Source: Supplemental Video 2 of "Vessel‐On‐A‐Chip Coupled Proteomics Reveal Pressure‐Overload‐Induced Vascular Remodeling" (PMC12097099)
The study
The authors build a microfluidic chip in which mouse aortic smooth muscle cells (MOVAS line) sit in a collagen gel above an elastic PDMS membrane. Cyclic air pressure in a layer below the membrane is used to model normal and hypertensive vessel stretch.

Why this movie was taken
It is part of the mechanical characterization of the chip. According to the methods, the gel here holds no cells: polystyrene microspheres (5 to 5.9 µm, the small dark dots) are set in rat tail collagen in the central channel as position markers. Pressure is cycled at 1 Hz, either 0 to 30 or 0 to 110 mbar; which one is used here is not stated. Single transmitted-light view on an inverted microscope, no fluorescence. The pale shapes at the left and right edges are probably the trapezoidal pillars bordering the channel, whose two columns are 1 mm apart. No scale bar or clock; the frame interval is not given.

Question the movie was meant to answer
Do the microspheres change position during pressure cycling, and if so, in which direction and by how much across the channel?

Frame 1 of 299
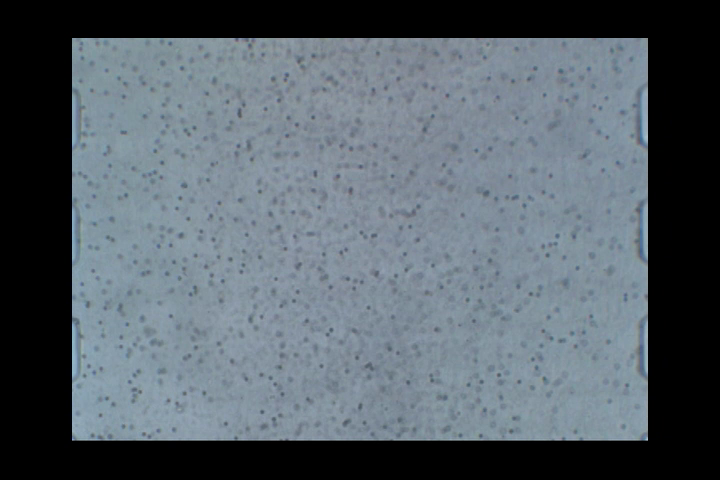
The system is a cell-free stand-in for the muscular layer of an artery wall: a collagen gel between two rows of pillars, resting on an elastic membrane. In a living artery, each pulse stretches the wall, and smooth muscle cells feel that strain through integrins gripping the surrounding matrix; in culture, cyclic strain can move contractile cells toward a synthetic state, although studies disagree on the direction [PMC9412035]. What a cell in this chip would feel therefore depends on how faithfully the collagen follows the membrane. Air pressure should bow the membrane and carry the gel with it, probably stretching it across the channel. The microspheres report that displacement only if the fibres hold them; pores averaging 12 to 18 µm have been measured in one rat tail gel [PMC6853323], so some beads may sit loosely.

Here the beads lie scattered through the whole width between the pillars, some crisp and others blurred, so they sit at several depths and sample the gel's thickness as well as its plane. Most are single, with a few pairs and short clusters, and the gel shows no visible tear or gap at the pillars. One frame cannot say whether the membrane is relaxed or loaded, so these positions are only a provisional reference. Uniform stretch would make displacement change steadily across the channel, whereas a shift of the whole chip would move beads and pillars together.

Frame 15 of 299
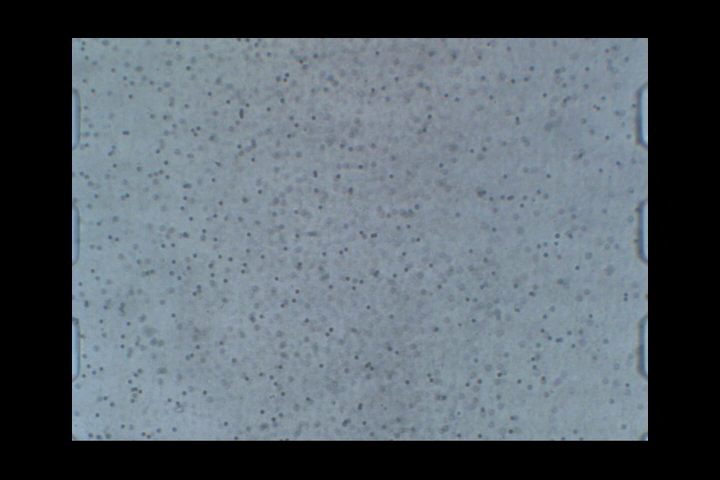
The collagen is driven from one pressure state toward the other: beads on both sides of the channel move toward the midline, typically 2 to 8 µm and at most about 12 µm (taking the pillar spacing as 1 mm), while beads near the midline stay almost still. The pillars hold their positions, so the gel's image deforms and the chip has not drifted. The move appears at frame 7 and eases back slightly at frame 12. The recording renews its image only about every five frames, so the jump between still pictures cannot tell a stepped pressure change from a smooth wave.

With the pillars fixed, inward motion implies in-plane shortening in the middle and relative lengthening toward the sides, so the strain is not uniform. Some overlapping beads separate and neighbours shift by very different amounts, probably because layers at different depths move unequally as the membrane bows. Whether this is loading or recoil stays open; a return outward would show that the gel responds elastically.

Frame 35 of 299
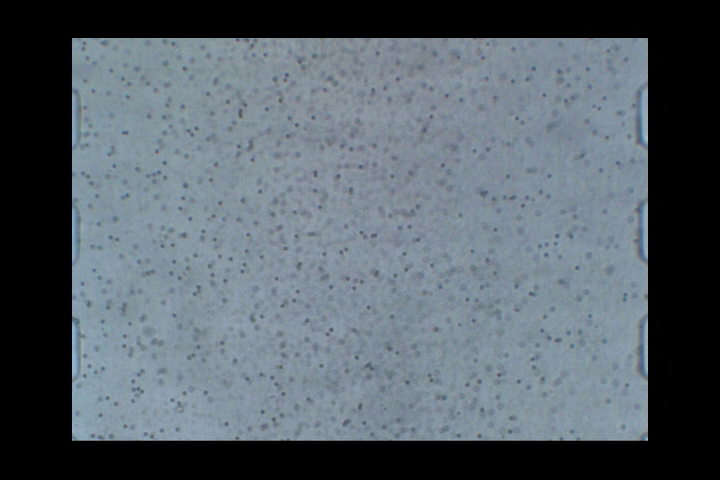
The collagen recoils and is displaced again, completing a full excursion, which answers the open question of reversibility: the network behaves largely elastically. Beads on both sides move outward toward their pillars at frame 17, are furthest out at 22, have begun to return at 27 and are most of the way inward at 32. The right half mirrors the left, while the pillars and near-midline gel barely move. The excursion is typically about 10 µm in beads that clearly move and close to 20 µm in the most mobile ones, larger than the net shift I gave earlier.

With an image only every five frames, the drive could be a smooth wave, and the cycle length is still uncertain by several frames. Some beads overlap in the outward state and separate again on return, consistent with reversible shear between depths. Compared with frame 15, beads toward the upper end of the channel sit about 2 to 3 µm further out and those toward the lower end slightly further in, more likely a difference in timing than permanent yielding. Smooth muscle cells here would probably feel repeating strain that varies with position; which state is pressurised remains unclear.

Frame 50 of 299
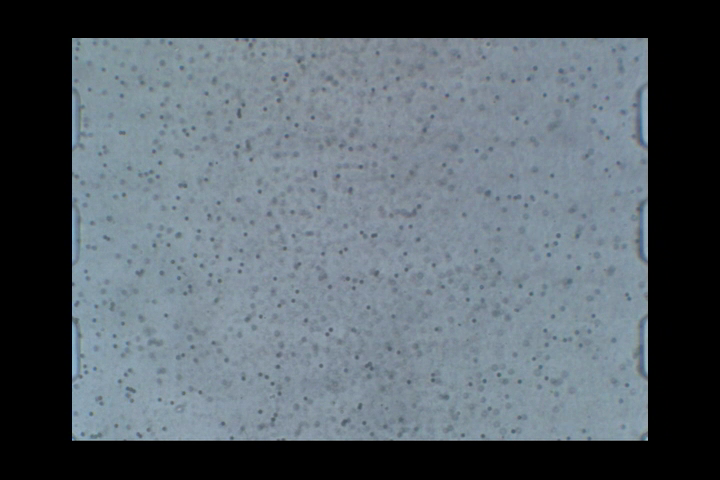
The collagen reaches its furthest inward position and then lets go, repeating the same deformation. Beads on both sides are furthest in at frame 37, about a quarter of the way out at 42 and almost fully out at 47. This is a gradual release over roughly ten frames seen as a few separate images, so it needs no stepped switch followed by creep.

Both halves take part. Between frames 35 and 50, clearly moving beads toward the lower end of the channel travel about 10 µm, up to 17, and those toward the upper end about 6 µm, up to 13 to 16, on the left and right alike. The difference along the channel is probably one of timing: the lower end runs slightly ahead, either because the camera reads its rows in sequence or because pressure arrives there first. Pillars and near-midline gel stay nearly fixed. Smooth muscle cells in such a gel would probably feel strain that depends on their distance from the midline.

The outward moves reach similar positions at frames 17 to 22 and 47 to 52, and the inward extremes fall at 7 and 37, so the cycle is near 30 frames at this sampling.

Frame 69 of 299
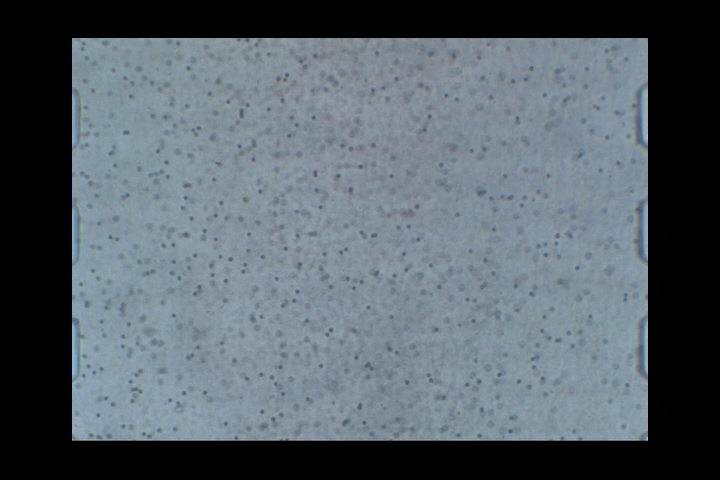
The collagen network is pulled inward a third time. Beads in both halves are furthest outward at frame 52, about a third of the way in at 57, fully inward at 62 and starting to ease back at 67. The inward extremes so far (about frames 7, 37 and 62) average near 28 frames apart, close to 1 Hz if playback is near 30 frames per second; the five-frame image spacing explains the unevenness.

Clearly moving beads travel about 9 to 12 µm in every quarter of the field, and the most mobile reach 17 to 18 µm. A paired bead beside the left pillars separates as it moves, again suggesting that layers at different depths slide by different amounts as the membrane bows.

The two sides of the channel respond alike, including the lower right, so my earlier impression of a weak right half was wrong. Within each region, though, some sharp beads scarcely move beside others that travel far, so embedded muscle cells at different depths would probably be strained unequally. The pillars stay fixed.

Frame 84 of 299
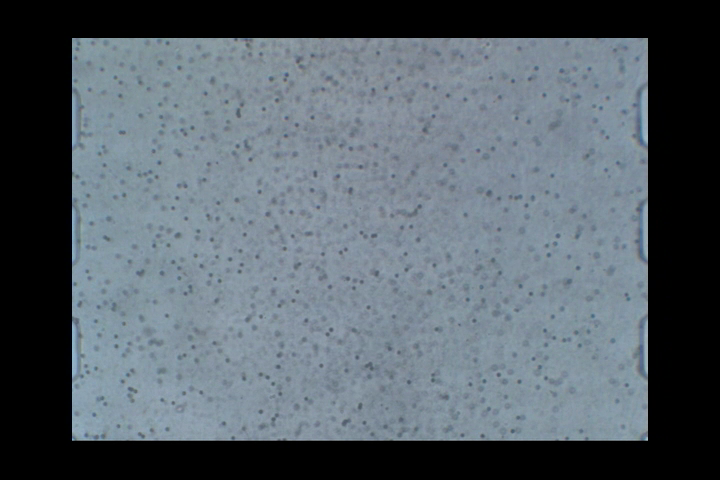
The collagen releases outward again. Beads in both halves are about halfway out at frame 72, fully out at 77 and only just beginning to return at 82. The release is gradual and lands close to the earlier outward position, supporting a regular drive and rapid elastic recovery.

Clearly moving beads travel about 8 to 13 µm, the most mobile 16 to 20 µm, on the left and right alike, while midline beads and the pillars stay almost fixed. Some neighbours travel unequally and converge, as expected if layers at different depths shift by different amounts.

Which state is pressurised remains a guess. A membrane doming up into the gel could push it away from the midline, which would make the outward state the loaded one. But the microscope looks through that membrane, and an air-filled dome would act as a diverging lens that draws the bead images inward. In either state the gel between midline and flank changes length most, and muscle cells there would probably feel the largest crosswise strain if the displacement is mechanical.

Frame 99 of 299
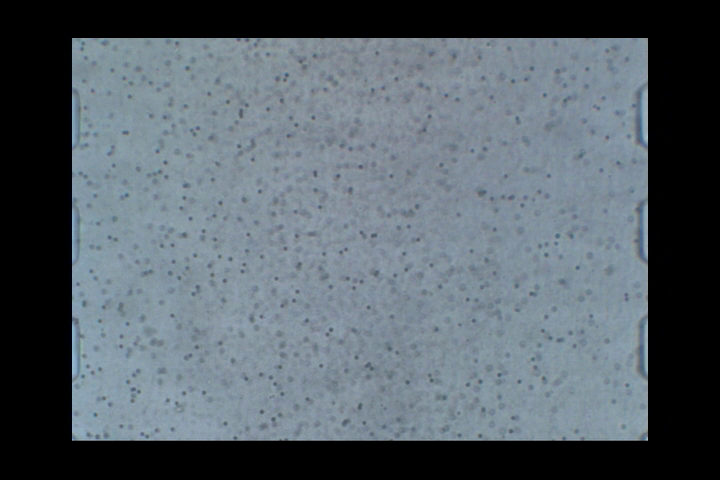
The collagen shifts inward a fourth time, so its layers again slide reversibly over one another. Beads in both halves are still outward at frame 84, about two thirds of the way in at 87, fully inward at 92 and already easing back by about a fifth of the excursion at 97. Between 84 and 99, clearly moving beads travel about 6 to 12 µm toward the midline, and the most mobile 13 to 18 µm, on the left and right alike, including the lower right. Beads near the midline and the pillars stay almost fixed. An overlapping pair beside the left pillars separates again, as expected if its members sit at different depths.

The inward extremes fall about 28 frames apart on average (near frames 7, 37, 62 and 92), alternating between 25 and 30 because a new image comes only every five frames. Irregular valve timing or changing gel mechanics is therefore not needed. Nothing suggests that the gel is yielding or tearing.

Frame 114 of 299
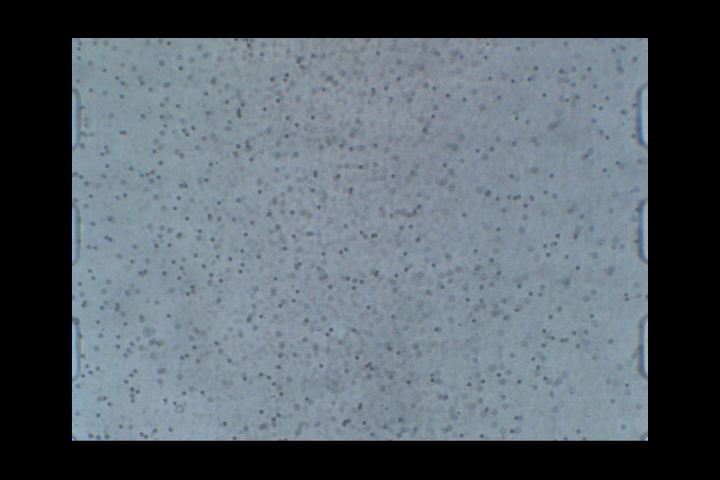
The collagen completes another outward excursion and is caught on its way back inward. Beads in both halves are still four fifths inward at frames 97 to 101, nearly out at 102, furthest out at 107 and about a quarter of the way back at 112. At the peak, clearly moving beads have typically gone about 10 µm.

The partial states on the way out and back look nearly the same. Bead pairs beside the left pillars that merge or separate at full excursion return to matching intermediate arrangements, so the gel appears to retrace its path with little visible hysteresis. These in-between positions fit a graded pressure wave, and the gel may follow with a slight lag.

At 114, beads remain displaced outward from frame 99 by about 4 to 10 µm in every quarter of the field, lower right included, with the upper end lagging the lower end; midline and pillar positions are unchanged. Embedded muscle cells would therefore probably feel repeatable strain that depends on their place across the channel.

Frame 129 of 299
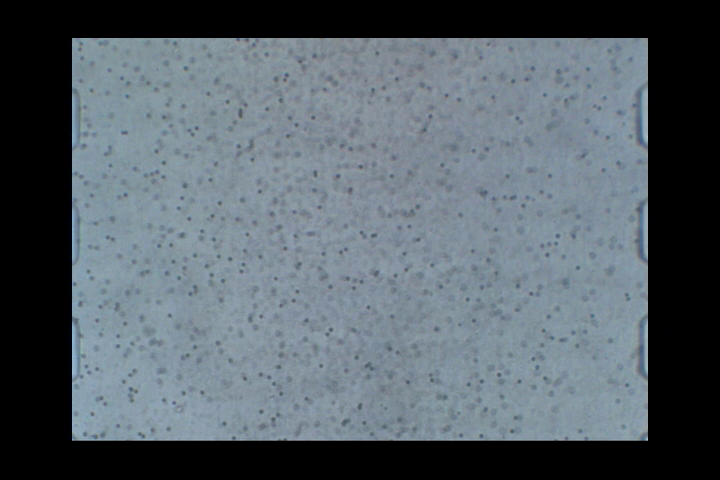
The collagen completes its fifth inward move and is already well into its release. Beads in both halves are fully inward at frames 117 to 126 and, at 127, about halfway back out: clear flank beads have moved about 5 µm outward, and the most mobile about 8 µm. The position then stays the same through 129 because the recording repeats that image, so the apparent pause says nothing about the pressure or about collagen relaxation.

Compared with 114, beads toward the upper end of the channel still sit about 4 to 6 µm further in, those toward the lower end only about 1 to 2 µm, on both sides alike. This again fits a lower end slightly ahead in the cycle, through row-by-row camera readout or early arrival of pressure. The midline gel and pillars stay nearly fixed.

Beads return close to previous inward positions, so the network still shows no clear yielding. Muscle cells embedded here would probably feel a graded pulse.

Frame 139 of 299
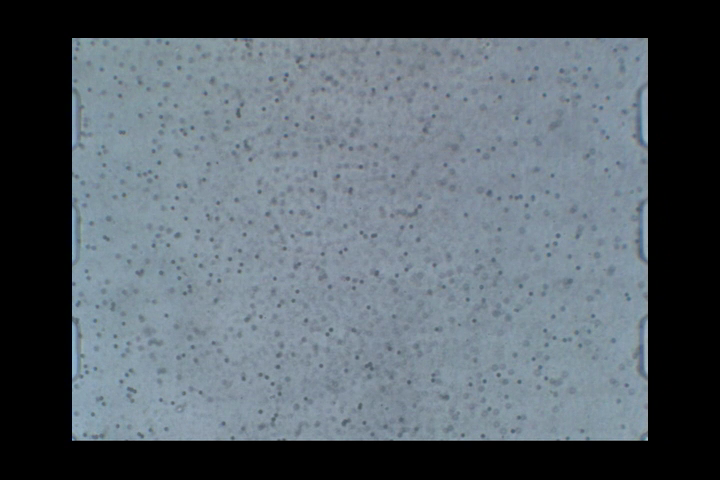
The collagen finishes its outward excursion. Beads in both halves, halfway out in the picture repeated to frame 131, are fully out at 132 and remain there in the next image at 137. Successive outward extremes are about 28 frames apart on average, supporting a steady drive.

Clearly moving beads cover a further 4 to 9 µm, the most mobile up to 13 µm, left and right alike, and the lower right takes part; the midline gel and the pillars scarcely move. Motion is almost entirely across the channel, with about 1 µm or less along it in typical beads. A simple magnification change from the gel rising would spread beads in both directions, so the network is probably being displaced sideways by membrane bending, although a membrane bowed only across the channel could also refract the light mainly crosswise. Beside the left pillars neighbours converge by different amounts, again indicating unequal movement at different depths. Embedded muscle cells would probably feel mainly crosswise strain.

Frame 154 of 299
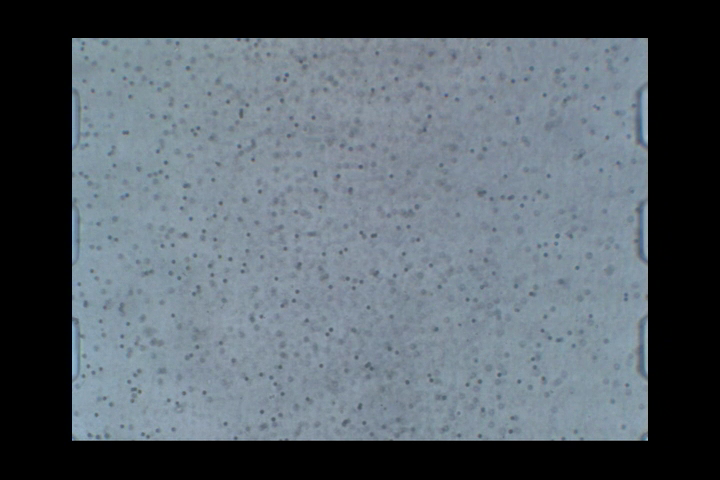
The collagen makes its sixth inward shift and then starts to ease back. Beads in both halves stay outward to frame 141, are about halfway in at 142, fully inward at 147 and have given back about a seventh of the excursion at 152, where the picture stays through 154. This small return is the first sampled part of the next outward release, and the rounded turn suits a graded pressure wave.

Compared with 139, clearly moving beads sit about 8 to 13 µm nearer the midline in every quarter of the field, and the most mobile 15 to 20 µm; the lower right is no exception, while the midline gel and pillars barely move. Close by, some sharp beads hardly shift, so the differences between neighbours are probably set by depth more than by region. A compact cluster near the left pillars spreads into a row, again fitting unequal movement at different depths. Embedded muscle cells would probably feel uneven but repeatable strain.

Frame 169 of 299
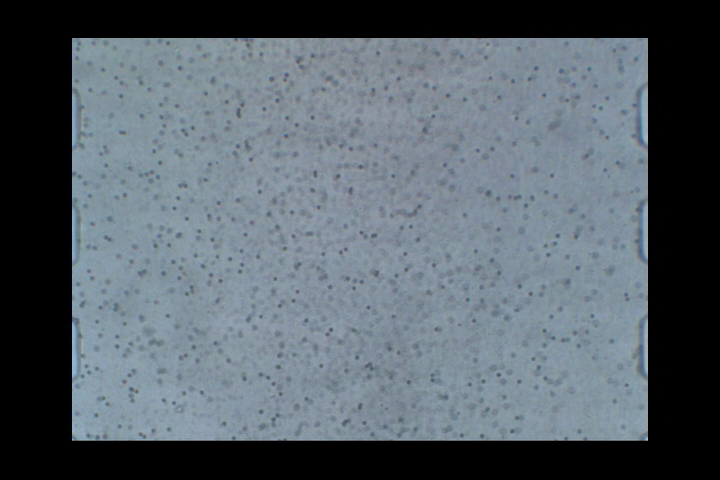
The collagen makes another outward excursion and begins to return. Beads in both halves are about 70 per cent of the way out at frame 157, furthest out at 162 and about a fifth of the way back in at 167. An overlapping pair near the left pillars changes its spacing at the same moments, so the peak near 164 is the normal turning point of the cycle and need not be a pressure overshoot.

Compared with 154, clearly moving beads end about 6 to 12 µm nearer their pillars, the most mobile 11 to 17 µm, on both sides and in the lower right too; the midline gel and pillars stay nearly fixed. A short row of beads beside the left pillars closes into a compact cluster again, so the network keeps retracing its path without visible yielding.

The outward extremes still follow one another at about 28 frames on average. With five frames between images, differences of a few frames in apparent onset carry no information about the valve.

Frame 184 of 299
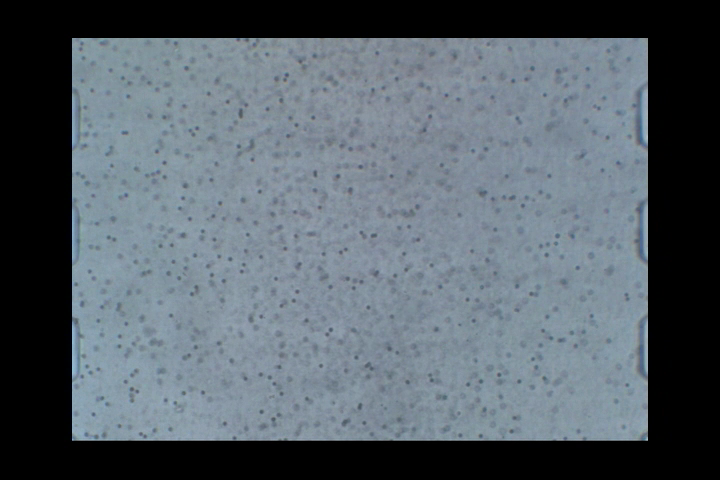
The collagen makes its seventh inward shift and then begins to release. Beads in both halves are only a fifth inward at frame 167, nearly fully in at 172, furthest in at 177, and about a third of the way back out at 182, the picture still showing at 184. That last change is the early part of the next outward move.

Compared with 169, clearly moving beads end about 3 to 9 µm nearer the midline, the most mobile 8 to 14 µm. The net shift is larger toward the upper end of the channel on both sides, as expected if the lower end runs ahead and has released more by 184. The midline gel and pillars barely move. An overlapping pair near the left pillars opens again, as expected from unequal movement at different depths.

The seven inward extremes average about 28 frames apart, and the five-frame image spacing accounts for the scatter, so the drive looks steady without timing jitter. After seven repeats, nothing suggests progressive yielding.

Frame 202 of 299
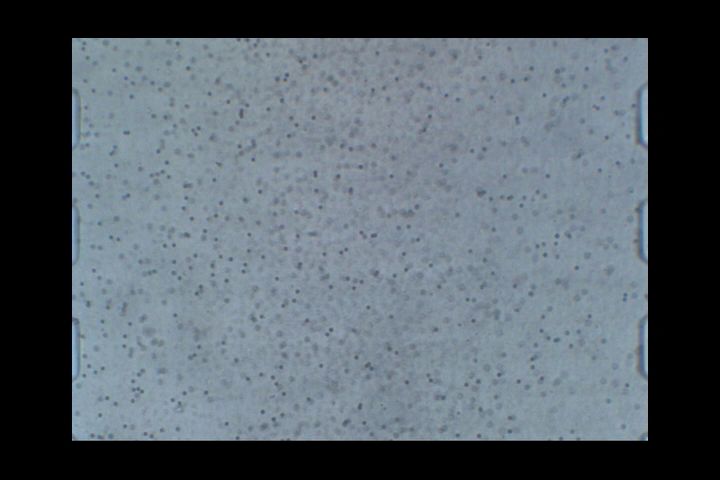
The collagen makes another full excursion, outward then inward. Beads in both halves are almost out at frame 187, furthest out at 192, about 40 per cent back in at 197 and fully inward at 202, the eighth inward shift. The partial release at 184 was therefore the start of this outward move.

A short row of beads beside the left pillars closes into a compact cluster in the outward state, reopens and spreads again by 202, so the network recovers its shape elastically, with probable shear between depths. Across this return, clearly moving flank beads travel typically about 12 µm and the most mobile about 22 µm; the midline gel and pillars stay nearly fixed.

Compared with 184, beads in all quarters sit about 3 to 5 µm further inward, and the lower right matches the lower left. Embedded muscle cells on both sides would probably feel similar strain, varying with depth and with distance from the midline. The rhythm of about 28 frames holds, with no visible yielding.

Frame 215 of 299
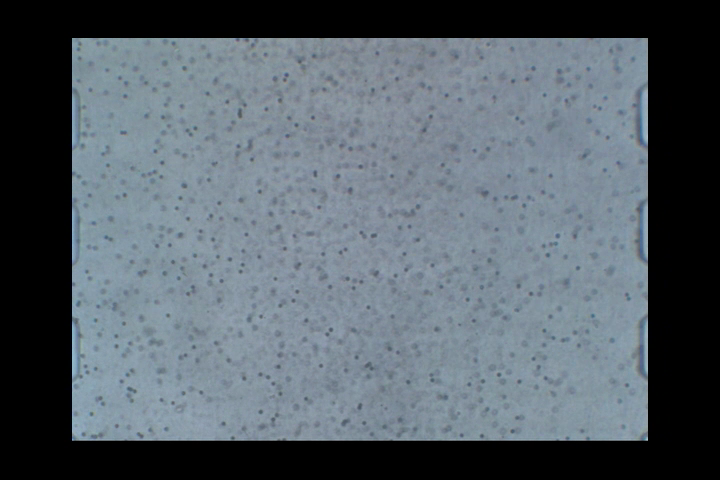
The collagen leaves its inward state and makes most of its eighth outward move seen from an inward position. Beads in both halves are fully inward at frame 202, have released about a tenth of the excursion at 207 and are roughly two thirds of the way out at 212, still the picture at 215. The small change followed by a large one is what a rounded pressure wave looks like when sampled every five frames, so no two-stage release is needed.

Since 202, clearly moving beads have gone about 7 to 9 µm toward their pillars, the most mobile 12 to 15 µm. Beads toward the lower end of the channel are a little further along than those toward the upper end, on the left and right alike, which fits a small difference in timing along the channel. The midline gel and pillars stay nearly fixed. The short bead row beside the left pillars draws together again, fitting reversible shear between depths. The rhythm still averages about 28 frames, with no visible yielding.

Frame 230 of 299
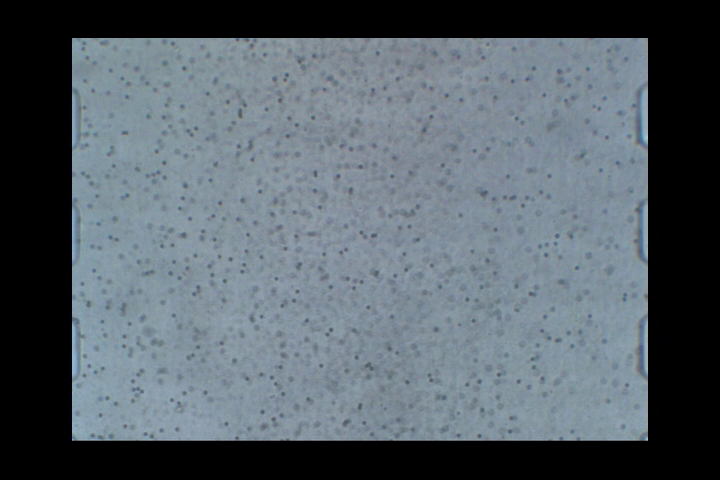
The collagen completes its outward move and then makes most of its ninth inward shift. Beads in both halves are furthest out at frame 217, have begun to return at 222 and are about three quarters of the way inward at 227, still the picture at 230. The small further outward step at 217 and easing at 222 are the end of one stroke and the start of the next, so they need no pressure overshoot.

Compared with 215, clearly moving beads toward the lower end of the channel sit about 7 µm further inward, up to 12 or 13, and those toward the upper end about 2 µm, up to 7 to 9, on both sides alike. The upper end had not gone as far out at 215 and returns slightly later, so its smaller net shift reflects timing along the channel and not weaker strain. Midline gel and pillars stay almost fixed. The bead cluster beside the left pillars opens into a row again, fitting reversible shear between depths. The steady rhythm suggests stable elastic coupling, so embedded muscle cells would probably receive the same location-dependent strain each cycle.

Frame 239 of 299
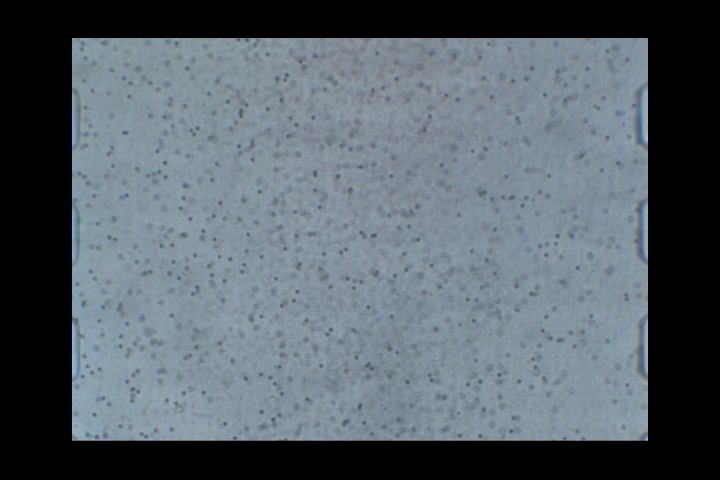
The collagen finishes its inward move and starts to let go. Beads in both halves are fully inward at frame 232 and, at 237, about a quarter of the way back out, where the repeated picture keeps them through 239. This is the early part of the next outward release; the apparent pause comes from the recording.

Compared with 230, clearly moving beads toward the lower end of the channel sit about 2 µm nearer their pillars, the most mobile about 5 µm, while those toward the upper end sit 1 to 2 µm nearer the midline. The pattern is the same on the left and right, so the two halves release together, and the difference lies along the channel: the lower end runs a few frames ahead of the upper. Row-by-row camera readout or the passage of pressure along the channel could both produce it. The midline gel and pillars stay nearly fixed. Unless pressure really does arrive unevenly, embedded muscle cells would probably feel the pulse at nearly the same time.

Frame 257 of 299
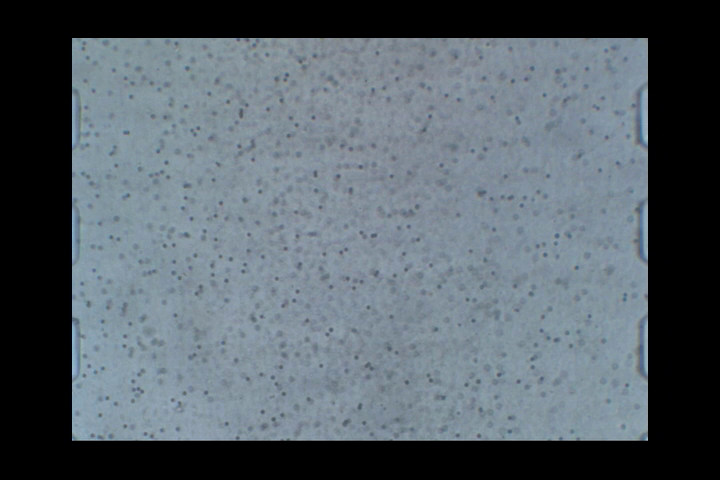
The collagen completes its ninth main outward shift, then springs back inward for the tenth time. Beads in both halves are nearly out at frame 242, furthest out at 247, a third of the way back at 252 and fully inward at 257. The partial release at 239 was therefore the first part of this outward stroke. The rhythm stays near 28 frames.

Beside the left pillars, the compact cluster at 242 reopens into a row by 257, again fitting reversible shear between depths. Compared with 239, clearly moving beads sit about 2 to 4 µm further inward, up to 7 µm, a little more toward the lower end of the channel and equally on both sides, with the midline gel and pillars almost fixed. The full stroke between 247 and 257 is much larger, typically about 12 µm in the flanks. The network still shows no visible yielding.

